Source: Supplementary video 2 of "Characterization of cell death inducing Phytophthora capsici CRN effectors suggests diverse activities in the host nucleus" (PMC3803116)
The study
The authors express three CRN effector domains from the plant pathogen P. capsici, already known to cause cell death when over-expressed, in Nicotiana benthamiana leaves. They compare the cell death and where each protein sits in the cell.

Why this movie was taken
It is one of four time-lapse videos (three CRNs and an empty-vector control expressing free GFP) made to check the condition of the cells used for localisation. Leaves were infiltrated with Agrobacterium carrying CRN79_188 (final OD 0.05) and filmed 48 h later on a confocal microscope, 40× water dipping lens, 3.3× zoom. Green should be the EGFP-CRN79_188 fusion; grey is transmitted light. The paper does not say what the blue colour is in this video. Single panel, 40 frames; the frame interval is not given and no clock is printed. Scale bar 20 µm.

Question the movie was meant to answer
What is the condition of leaf epidermal cells expressing this protein at 48 h, judged by what does or does not move in them, and how is the green signal distributed?

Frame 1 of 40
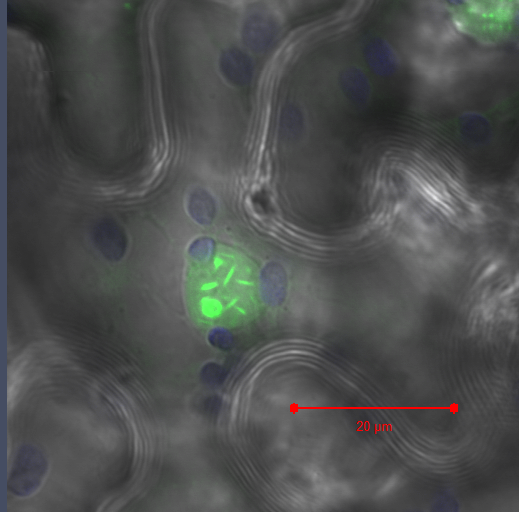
These are lobed pavement cells of the leaf epidermis, in which a large central vacuole normally presses a thin layer of cytoplasm against the wall. In a healthy cell, myosin motors on actin filaments use ATP to drive cytoplasmic streaming, which carries small organelles along and shifts plastids and the nucleus. Movement is therefore a readout of energy supply, cytoskeleton and intact membranes, and the experiment asks whether it persists 48 h after infiltration with the effector construct.

The EGFP-CRN79_188 fusion is concentrated in what is almost certainly a nucleus, about 10 µm across, with only faint signal outside it. Within, the fusion forms a diffuse nucleoplasmic pool, several rods roughly 2 µm long and one round body nearly 3 µm wide. That body could be the nucleolus or a large aggregate; without a nucleolar marker I can't tell. The rods may be assemblies of highly expressed protein or fusion bound to a nuclear structure. A second body at the field's edge also carries signal, with bright dots.

The oval bodies, several against the nucleus, are probably chloroplasts, their signal likely chlorophyll autofluorescence. Plastids and nucleus keep clear outlines, and I see no obvious collapse, but a still cannot show whether the cytoplasm is streaming.

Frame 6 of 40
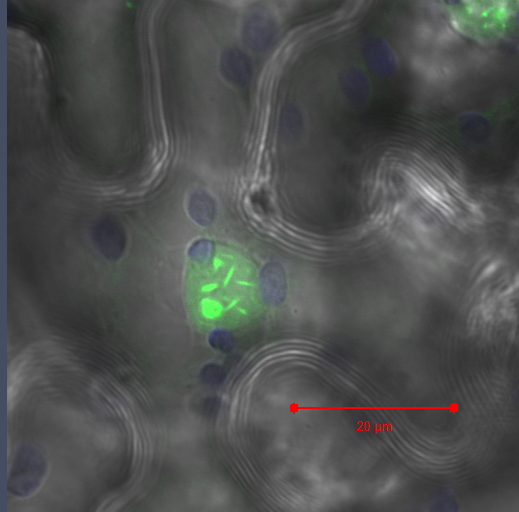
The cytoplasm around the nucleus appears to be moving. Small dark granules, probably mitochondria, Golgi bodies or other vesicle-sized organelles, sit in different places from one frame to the next, and the fine cytoplasmic strands beside the nucleus change their course. That fits actin–myosin transport, but I can't follow one granule securely here, so Brownian jitter or drift through the focal plane remains possible for some of them.

The large bodies barely move: the nucleus holds its place and the plastids touching it shift by only a fraction of a micrometre, so they are probably anchored or too bulky to be carried along quickly. Inside the nucleus, the EGFP-CRN79_188 rods and round body keep the same shapes and arrangement, so they behave as stable assemblies rather than particles diffusing freely. In the nucleus at the field's edge, the rows of dots in the first frame give way at the very next frame to a few spots, a rod and a rounder body, then stay put; that single jump is most likely coarse coding of the opening frame, not rearrangement. The rounder body there brightens slowly. No shrinkage or rupture is visible.

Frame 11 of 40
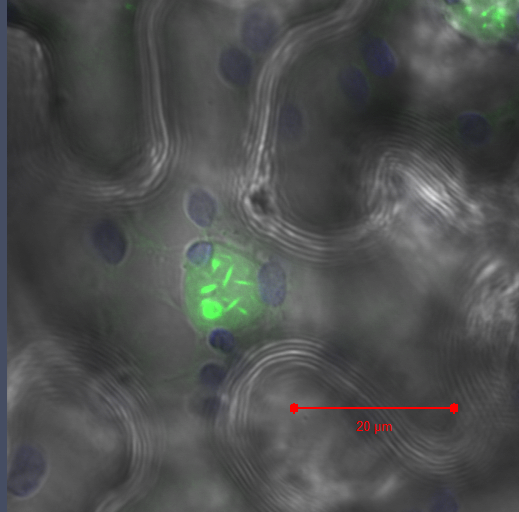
The cytoplasm around the nucleus keeps rearranging. Dark granules along the nuclear margin appear in new places while others vanish, and the fine strands running from the nucleus toward the plastid beside it shift and change in brightness. This strengthens the case for continuing actin–myosin transport, although I still can't track single granules, and some may simply leave the focal plane. Those strands carry faint green signal, so a little fusion, or free EGFP cleaved from it, may lie in the cytoplasm; weak autofluorescence is also possible.

The plastid away from the nucleus creeps by about half a micrometre. The one capping the nucleus moves less, and the nearest EGFP-CRN79_188 assemblies shift slightly with it, while the large round body stays put. The moving cytoplasm is probably nudging or slightly deforming the nucleus. The rods otherwise keep their shapes and spacing, with no visible growth, fusion or dispersal. The nucleus and plastids remain intact, with no sign of collapse.

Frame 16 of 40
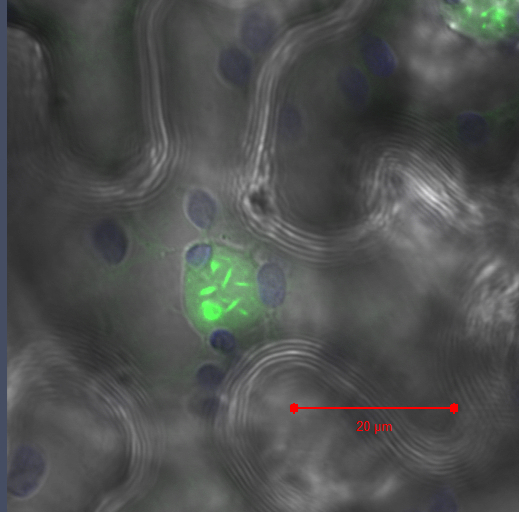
The cytoplasm around the nucleus is still being remodelled. Three dark granules stand in file between the nucleus and the neighbouring cell wall in frames 12–14, but only one remains there by frame 16. The fine strands on the vacuole-facing side of the nucleus fade, a granular one becomes clearer beneath the adjoining plastid, and the strand toward the outlying plastid fills out with faint signal. Such turnover of strands and organelles is what a working actin network with myosin-driven transport would produce, and suggests that the cell still has ATP and an intact tonoplast. Focus drift alone is a poor explanation, because most nuclear rods stay equally sharp while the granules come and go.

The nucleus and its attached plastids shift by only a few tenths of a micrometre. The EGFP-CRN79_188 rods move with the nucleus and nearly keep their spacing, so they are probably held within the nuclear interior rather than drifting freely. The diffuse nucleoplasmic pool is nearly unchanged, while the round body dims slightly and shows a dim centre more plainly. The fusion neither leaks visibly into the cytoplasm nor assembles further, so the nuclear envelope appears to be holding.

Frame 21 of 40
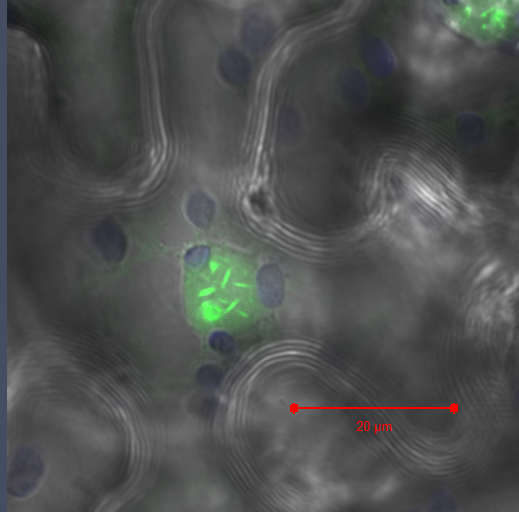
The cytoplasm keeps circulating around a nearly stationary nucleus, so the cell still appears to be powering transport at mid-movie. The dark granule between the nucleus and the neighbouring wall slides about 1.5 µm along the nuclear margin in one frame, to the edge of the capping plastid, and is gone two frames later. Another, in the strand toward the outlying plastid, moves 1–2 µm toward that plastid over two frames, while a bright particle in the same strand later sits almost still. The granular strand beneath the adjoining plastid, which became clearer earlier, is less distinct again, so these tracks appear to be short-lived. Actin–myosin transport remains the likeliest cause, though each run is too short to be certain that it is the same granule.

The nucleus shifts by only about 0.15 µm and the capping plastid by about 0.25 µm. Nearby walls creep about 0.1 µm in the same sideways direction, so part of this is slow movement of the tissue. The EGFP-CRN79_188 rods travel with the nucleus and nearly keep their spacing, again suggesting confinement inside it. The faint signal in the strand looks slightly clearer, but the nuclear pool shows no obvious loss, so I see no evidence of leakage.

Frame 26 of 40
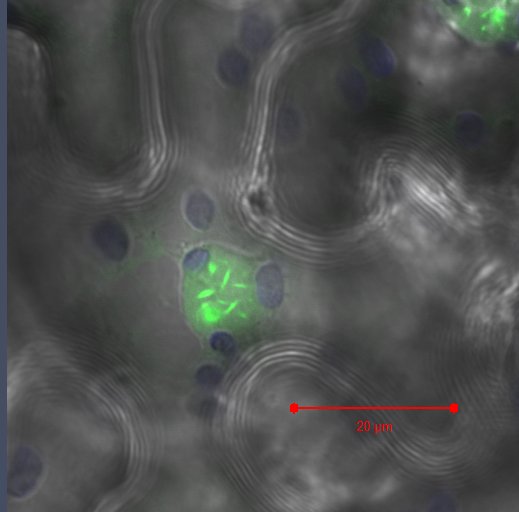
The cytoplasmic bridge between the nucleus and the outlying plastid carries a dark granule on a long directed run. From frame 22 it leaves the strand near the capping plastid and heads across the bridge toward the neighbouring wall, covering about 2 µm in each of three successive frames before it blurs. Steady steps of this size are hard to explain by Brownian jitter and fit an organelle pulled by myosin along actin. The bridge itself goes on broadening into a sheet with a sharper edge against the vacuole, probably because inflowing cytoplasm pushes the tonoplast aside, although a small focus change could sharpen the edge. The smooth, continuous outline along the vacuole-facing side of the nucleus suggests that the tonoplast is intact, which argues against vacuolar collapse, a common late step in plant cell death.

The capping plastid shifts nearly half a micrometre toward the nuclear interior, while the plastid on the opposite flank moves much less. The EGFP-CRN79_188 rods shift about 0.2 µm in the same direction, so local pressure on a deformable nucleus is likely. The round body dims and looks more like a ring around a dim centre, and a thin rod beside it becomes clearer. In the second nucleus the round body brightens meanwhile, so a shifting focal plane explains this better than bleaching. Faint signal spreads with the bridge, without visible nuclear loss.

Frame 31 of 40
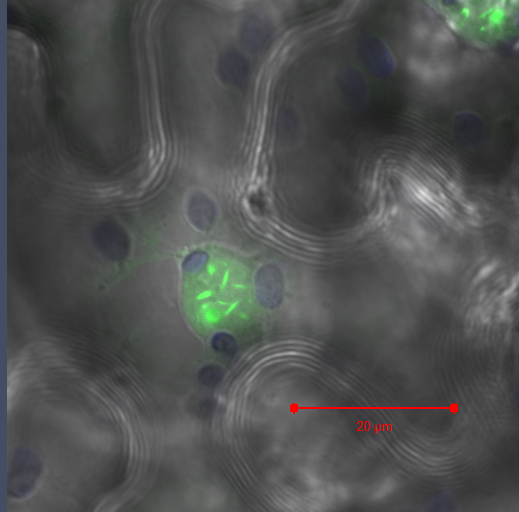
The cytoplasm keeps carrying organelles through the bridge, and a second granule follows much the same path as the one before it. It starts midway between the nucleus and the outlying plastid, moves under 1 µm in the first frame, then speeds up, covering roughly 3.5 µm in three frames toward the neighbouring wall before it becomes hard to see. Two successive runs on one route at uneven speed suit organelles pulled by myosin along a shared actin track better than Brownian jitter, although similar granules could be swapping places. Other granules stay beside the capping and outlying plastids, so transport is selective or intermittent. By the end, a beaded strand carrying faint signal marks the bridge's lower edge.

The plastid above the nucleus shifts by about 0.25 µm, and the capping plastid presses a further 0.2–0.3 µm in rather than recovering. The EGFP-CRN79_188 rods stay in place, but the round body keeps fading, the thin rod beside it stands out more, and one rod on the far side weakens. The round body in the second nucleus gains brightness over the same frames, which again suggests that the optical section is moving through the nuclei. The nuclear margin stays smooth. Persistent nuclear assemblies thus coexist with active cytoplasm: this cell shows no visible sign of dying yet.

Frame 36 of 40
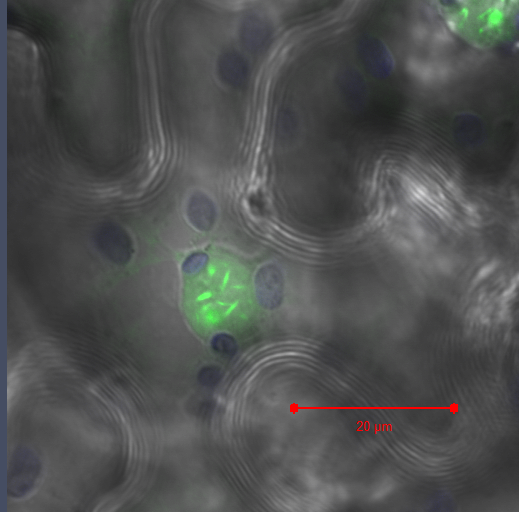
The cytoplasm keeps delivering organelles on both sides of the nucleus. A dark granule below the outlying plastid advances about 3 µm toward the nucleus in unequal steps and then fades from view, while another creeps about 2 µm along that plastid's nucleus-facing margin. On the opposite flank another granule, probably the same one throughout, approaches the nucleus slowly, then jumps about 3 µm between two consecutive frames and reaches the flanking plastid. Two granules end up on top of the nuclear margin. Such uneven, directed runs again favour actin–myosin transport over Brownian motion, with the nucleus as a junction for several tracks.

The outlying plastid creeps about 0.4 µm toward the nucleus, more than the walls, which shift by 0.1–0.2 µm at most, so it is probably dragged by the same cytoplasm. The beaded strand below it fades as the bridge is remodelled.

The EGFP-CRN79_188 rods keep their places. The round body grows dimmer and more diffuse and loses its ring-like look, while the thin rod beside it stays distinct, as expected if this body is leaving the focal plane; real dispersal can't be excluded. The nuclear margin stays smooth and the nuclear signal remains concentrated, so I still see no sign of collapse.

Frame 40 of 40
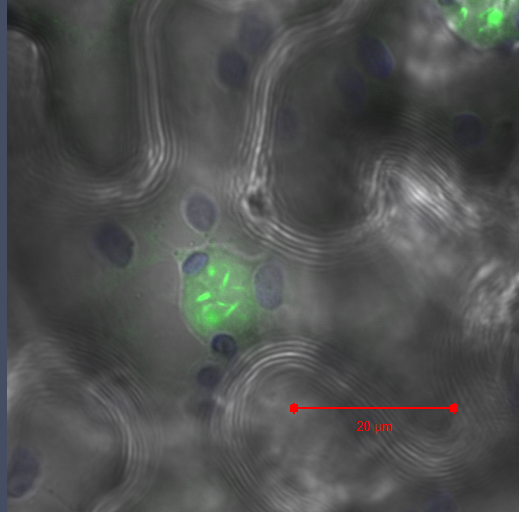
The cytoplasm is still transporting organelles as the movie ends. The pair of dark granules on the nuclear margin has moved on or left focus, and several granules now line the fine strands between the nucleus, the plastid above it and the outlying plastid, while one stays against that plastid's margin. The bridge thins a little. The plastids touching the nucleus hardly move, by about 0.1 µm, no more than the nearby walls. In an adjoining cell, a small dark particle shows clearly in frames 37 and 38, about 2 µm apart, so motility is probably not limited to this cell.

The EGFP-CRN79_188 rods persist in the same arrangement and the nuclear margin stays smooth, but the round body is now a faint, diffuse patch. The second nucleus contains a bright round body and elongated assemblies, so this pattern is not peculiar to one nucleus.

Taken together, at 48 h this cell looks alive, with the fusion overwhelmingly nuclear. Whether death follows later, or transport is slower than in controls, can't be judged without longer filming and a known frame interval.

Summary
Pavement cells spread a thin layer of cytoplasm around a large vacuole and move organelles through it, normally with myosin motors on actin filaments (PMC4591342). In this cell that transport appears to persist throughout. Times can only be given as frames. In frames 1–21, dark granules change position and fine strands around the nucleus form and fade. By frame 26 a strand toward the outlying plastid has broadened into a bridge, which thins again after about frame 31. In frames 22–29 two granules run about 6 and 3.5 µm along the same route, and in frames 31–36 others make uneven runs of 2–3 µm. Granules still line the strands at frame 40.

The nucleus creeps by roughly 1 µm, its rods turning together by about 8°, and the capping plastid advances by up to 2 µm. Nearby walls also shift by about 0.5 µm, so tissue drift explains part of this. The EGFP-CRN79_188 fusion stays concentrated in the nucleus. Its rods largely keep their arrangement, but the round body loses about 40% of its brightness, while the round body of the second nucleus roughly doubles. Opposite changes in one field point to a moving focal plane or tilting tissue more than to bleaching or remodelling.

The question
The movie answers partly on cell condition and clearly on distribution. The main cell looks alive at 48 h: organelles move in every part of the movie, the vacuole-facing edge of the cytoplasm stays smooth, and the nucleus does not rupture. Its fluorescent outline shrinks by about 10%, probably through plastid indentation and focus change, so slight real shrinkage can't be excluded. Granules and strands also move in the free-GFP control, but without the frame interval speeds can't be compared. Essentially one cell is assessed, so early stress or later death remains possible.

The fusion is overwhelmingly nuclear in every frame: a diffuse nucleoplasmic pool, rods and a round body, with only faint signal in the cytoplasm, excluded from plastids and vacuole. Free GFP instead fills the control nucleus smoothly, leaves a dim nucleolus, and lights the cytoplasm readily; CRN20_624 gives a finely speckled nucleus with a dim nucleolus. Rods are therefore not a general result of expressing GFP or any CRN.

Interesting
First, the fusion forms rods about 2 µm long alongside a round body. Earlier work with a fibrillarin marker placed CRN79_188 mainly in unknown nuclear bodies and also around the nucleolus (PMC3607596). The round body here has a dim centre in mid-movie and overlies a darker disc in transmitted light, so it is probably fusion around a nucleolus; without the marker this is a guess. The rods could be ordered assemblies made by overexpression, or fusion bound to a host structure. Photobleaching recovery, lower expression, a nucleolar marker and electron microscopy would help.

Second, several plastids press against the nucleus, and the capping one seems to indent it. In other *N. benthamiana* work, plastids cluster around nuclei during immune responses (PMC5815851), and some Agrobacterium strains alone raise the median from 2 to 4–5 plastids per nucleus (PMC4062310). The contact is clear but its cause is a guess. Counting perinuclear plastids in CRN, empty-vector and uninfiltrated cells, with actin disrupted in some, would test it.

Third, the two round bodies change in opposite directions. If focus is the cause, timed z-stacks should show constant total signal in each; if the fusion is exchanging or dispersing, the total in one body would fall even when its whole depth is imaged.

